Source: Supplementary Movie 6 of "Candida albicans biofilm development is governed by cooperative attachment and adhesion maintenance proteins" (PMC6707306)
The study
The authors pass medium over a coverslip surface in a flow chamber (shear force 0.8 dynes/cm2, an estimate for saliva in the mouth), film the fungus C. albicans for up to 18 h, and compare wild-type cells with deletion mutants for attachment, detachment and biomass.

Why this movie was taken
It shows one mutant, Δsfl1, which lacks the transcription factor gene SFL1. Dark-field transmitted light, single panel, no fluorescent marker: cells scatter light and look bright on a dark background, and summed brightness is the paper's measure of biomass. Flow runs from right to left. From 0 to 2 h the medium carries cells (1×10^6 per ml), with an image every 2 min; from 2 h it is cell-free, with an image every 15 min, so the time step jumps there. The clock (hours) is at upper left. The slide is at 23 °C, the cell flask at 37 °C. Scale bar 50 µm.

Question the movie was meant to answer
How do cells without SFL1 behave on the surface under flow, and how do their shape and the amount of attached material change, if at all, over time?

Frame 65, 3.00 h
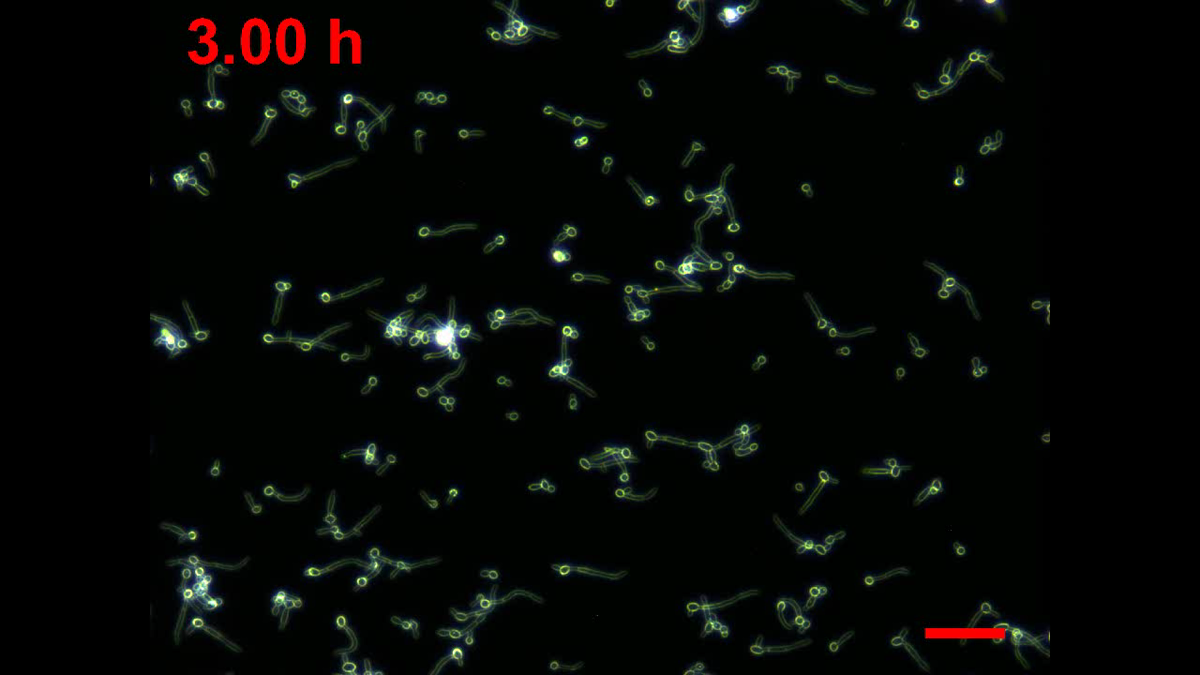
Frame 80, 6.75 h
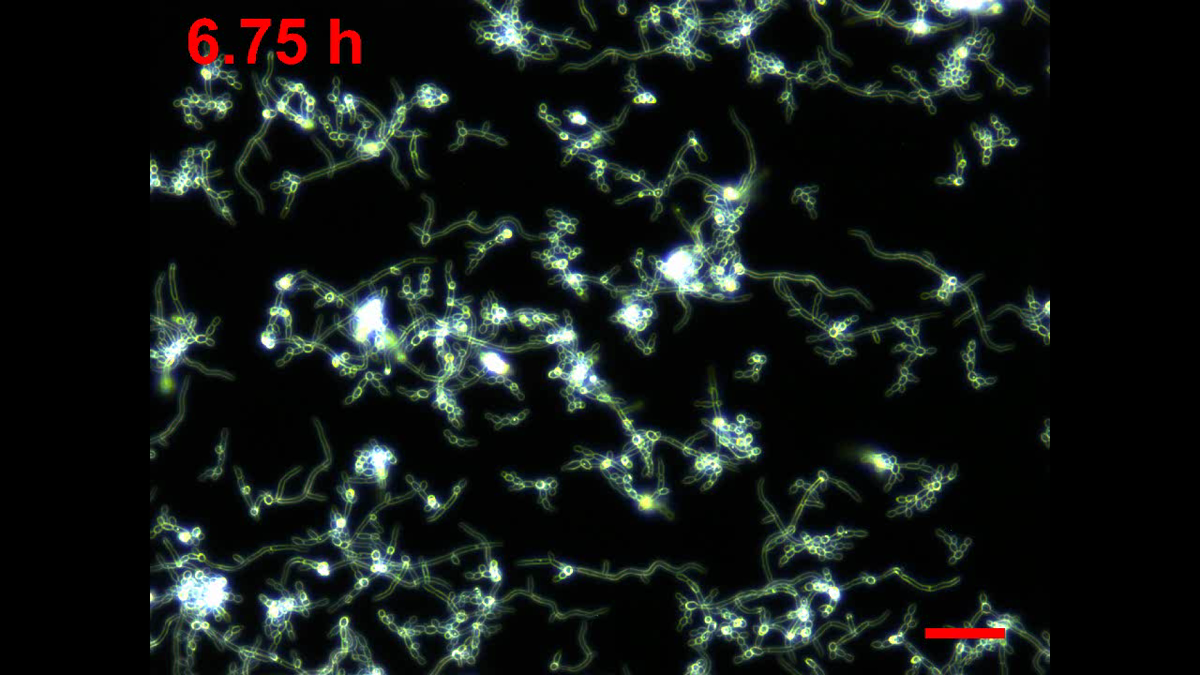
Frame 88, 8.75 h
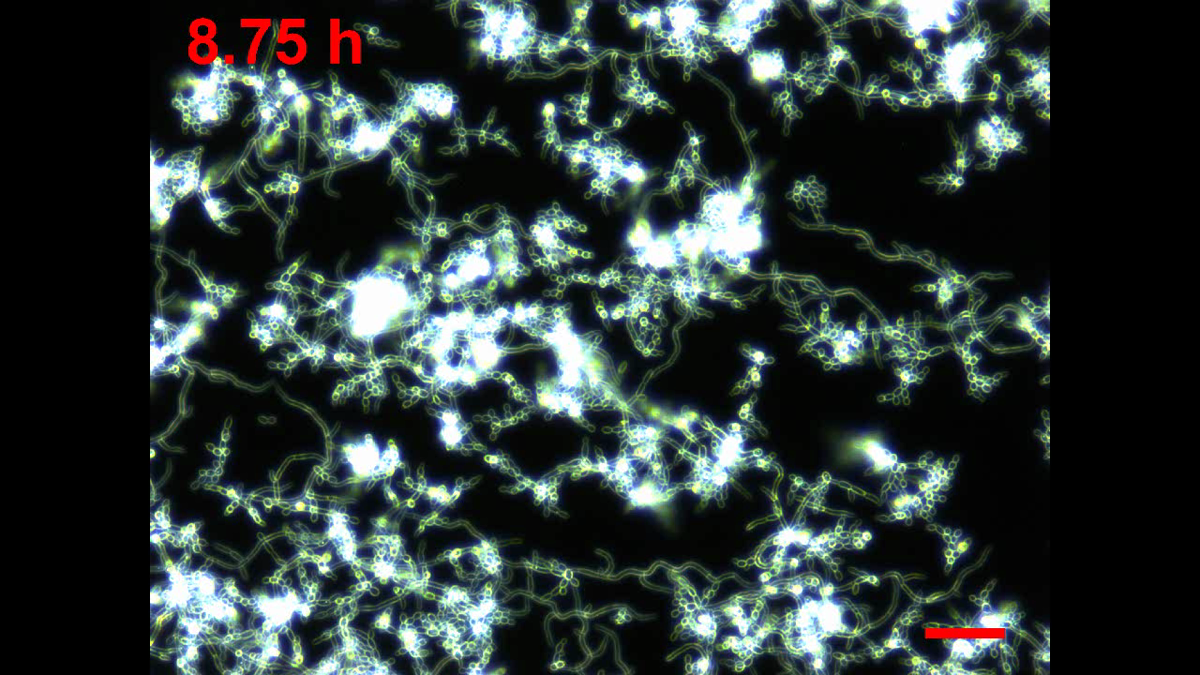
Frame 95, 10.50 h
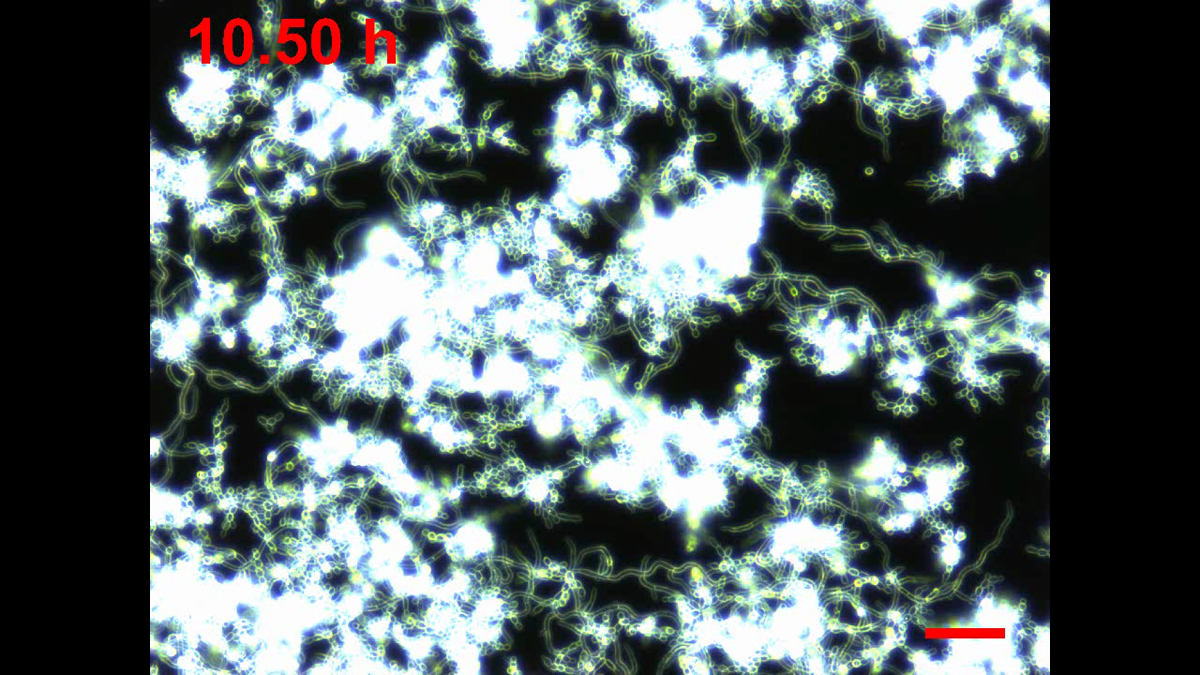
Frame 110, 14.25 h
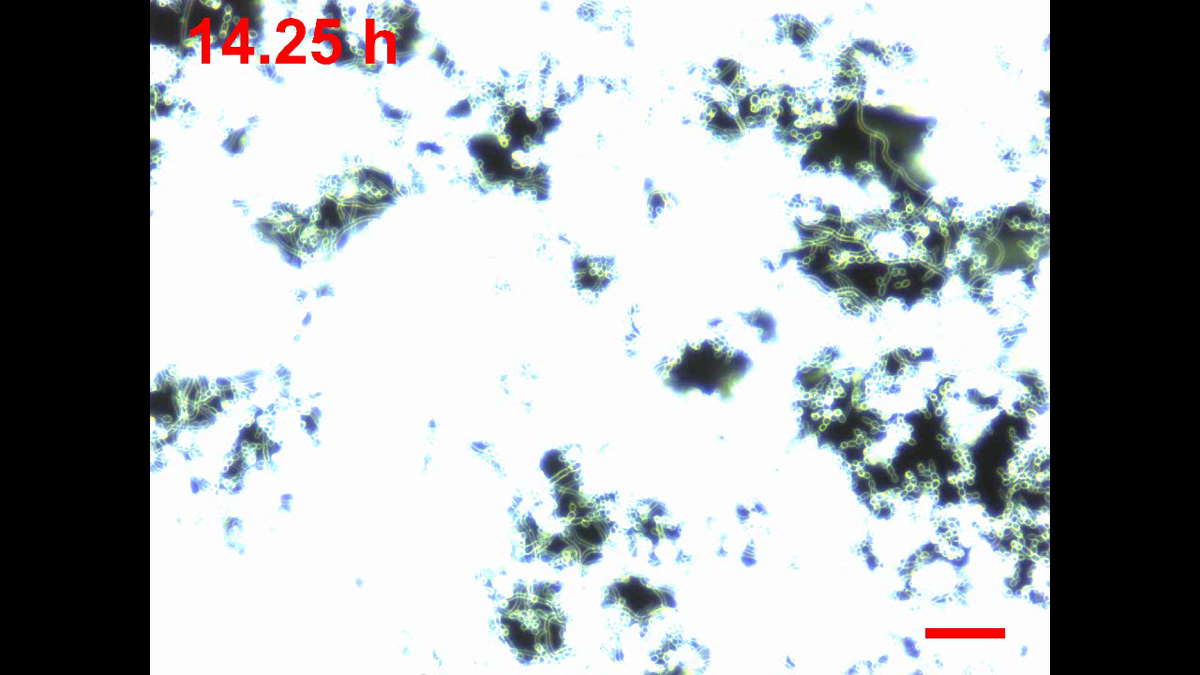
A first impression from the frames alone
Late recruits at 23 °C stay yeast-form, whereas many seeded founders of the same mutant made tubes. Seen: from about 10.5–12.25 h, isolated round cells and pairs appear on bare glass between colonies and become budded pairs and small clusters. I see no obvious long tube from these newcomers by 13 h. Many first settlers, by contrast, carried tubes at landing or within about an hour. Inference: losing Sfl1 and touching glass under flow may not be enough to start a tube. The founders' recent 37 °C flask history, culture age or fresh-medium shock may be needed, so these recruits act as an unplanned internal control. Dispersal of yeast-form cells from C. albicans biofilms is established in other work; the source of these cells is not seen here.

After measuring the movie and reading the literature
Four late fungal arrivals bud without making tubes
In one movie of a fungus mutant prone to making long tubes, all four late arrivals that could be followed on bare glass only budded (just one of them landed as a single cell), and since about ten of 40 original settlers that started growing late also budded, the late arrivals do not look like a special group.

The test the finding needs, the first outgrowth of late recruits against founders, can be made on only one recruit. Four arrivals on bare glass could be followed between 10.5 and about 13.5 h in this one movie; a lone cell, a pair and two triplets. None of the four made a tube. Three had already budded before landing, and all were eventually hidden by neighbours or saturation. So what is seen is true but thin.

The founders are mixed. Of 40 followed from landing, 20 made tubes and 4 elongated outgrowths starting before about 1.8 h; 10 that waited until about 2.25 h or later budded; 4 with late or uncertain starts were elongated; 2 could not be scored (by eye, not blind). Late recruits therefore resemble the founders that started late. Measured extension agrees in the curated set at one threshold (after 2.3 h, 7 of 8 cells gained 9-11 px against 11-22 px for cells starting at 1.0-1.7 h), but at a second threshold the groups overlap. An automatic rerun weakens the timing effect to rho -0.27 and -0.37, and it disappears once cell size is controlled, while size keeps its effect. Timing and size cannot be separated here.

The first reader's cause, lack of a recent 37 °C flask or fresh-medium shock, is untested. No movie was seeded from a 23 °C flask. Recruits also differ in age, medium, crowding and source. Three cells first seen at 2.0 h, presumably after the longest warm incubation, budded, which speaks against warmth being enough; two landing at 1.5-1.6 h made tubes. Wild type offers no contrast because its founders make no long tubes, and hog1 fills the field too early. A possible sfl1-hog1 difference in late tube starting appears at one threshold and not at the other.

The principle is in print. WT cells diluted into 37 °C YPD start tubes but do not maintain them, and need release from farnesol. sfl1 cells are yeast before dilution and farnesol still blocks them. Small cells are slow to make germ tubes. The nearest paper, from the same laboratory, reports wild-type colonies founded by cells detached upstream. What remains new is four budding late arrivals in one sfl1 movie, which the source paper does not score in its text or in Fig. 3, and which sit awkwardly with its statement that growth came only from cells that stayed attached.

Verdict: a real but small and mostly expected observation; cause undetermined.

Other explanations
(1) Cell size: small cells are slow to make tubes. For: size rho 0.45-0.73 with extension, partial 0.36-0.38 after onset; published for sorted WT cells (PMC9130707). Against: the one single recruit (about 70 px) is within the landing area of tube-making founders (38-105 px), n=1, thresholds differ. About 40%, compatible with the main account.
(2) Late medium or crowding represses tube starts (recycled filtered YPD). For: dense field. Against: existing tips still extend at 10-13 h, and founders already bud at 2.25-3.5 h in a sparse field. About 15-20%.
(3) Small n and short watch hide a real tube fraction. 0 of 4 has a one-sided 95% upper bound of about 53%; for single-cell landings it is 0 of 1, which bounds nothing. About 25% that a tube fraction of tens of percent was missed.
(4) Recruits are cells pushed or dropped from adjacent colonies, not travellers from upstream. Not excluded at 15-min spacing.
(5) Splice, drift or focus artefact: not supported at these frames.

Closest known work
Nearest, opened: PMC5715965, same laboratory and flow system. WT at room temperature forms blastospore colonies, and new colonies keep forming from cells detached upstream; hog1 sustains hyphae at room temperature. Same: late re-seeding by budding cells. Left as new: only that 4 late arrivals in one sfl1 movie also bud.
PMC3139633 (opened): in WT liquid culture, 37 °C YPD without serum gives germ tubes that are not maintained; 30 °C YPD gives yeast; initiation needs 37 °C and farnesol release. Same principle; not flow, not sfl1.
PMC6968649 (opened): sfl1 cells are yeast before inoculation, make hyphae in 37 °C YPD even at acidic pH, but not with farnesol. Already shows that Sfl1 loss alone does not start a tube; no surface or 23 °C test.
PMC3744398 (opened): sfl1 is yeast in SD at 30 °C, filamentous with serum at 30 °C.
PMC9130707 (opened): small cells form germ tubes late.
PMC6106089, PMC2847914 (not opened; abstracts): yeast dispersal from biofilms.

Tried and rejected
Threshold-50 tracker: missed visible tubes, rejected. Lower thresholds recovered most but gave threshold-dependent late-group values. Length tracking of R1, R2 and R4 failed as they merge with bright colonies, so they were read by eye. R3, R7 and R8 rejected as growth from or contact with neighbours; R5 and R6 are the same event as R4. WT automatic scoring gave 5-9 cells, with a positive onset-extension trend (rho 0.54-0.82, not significant), too few to use.

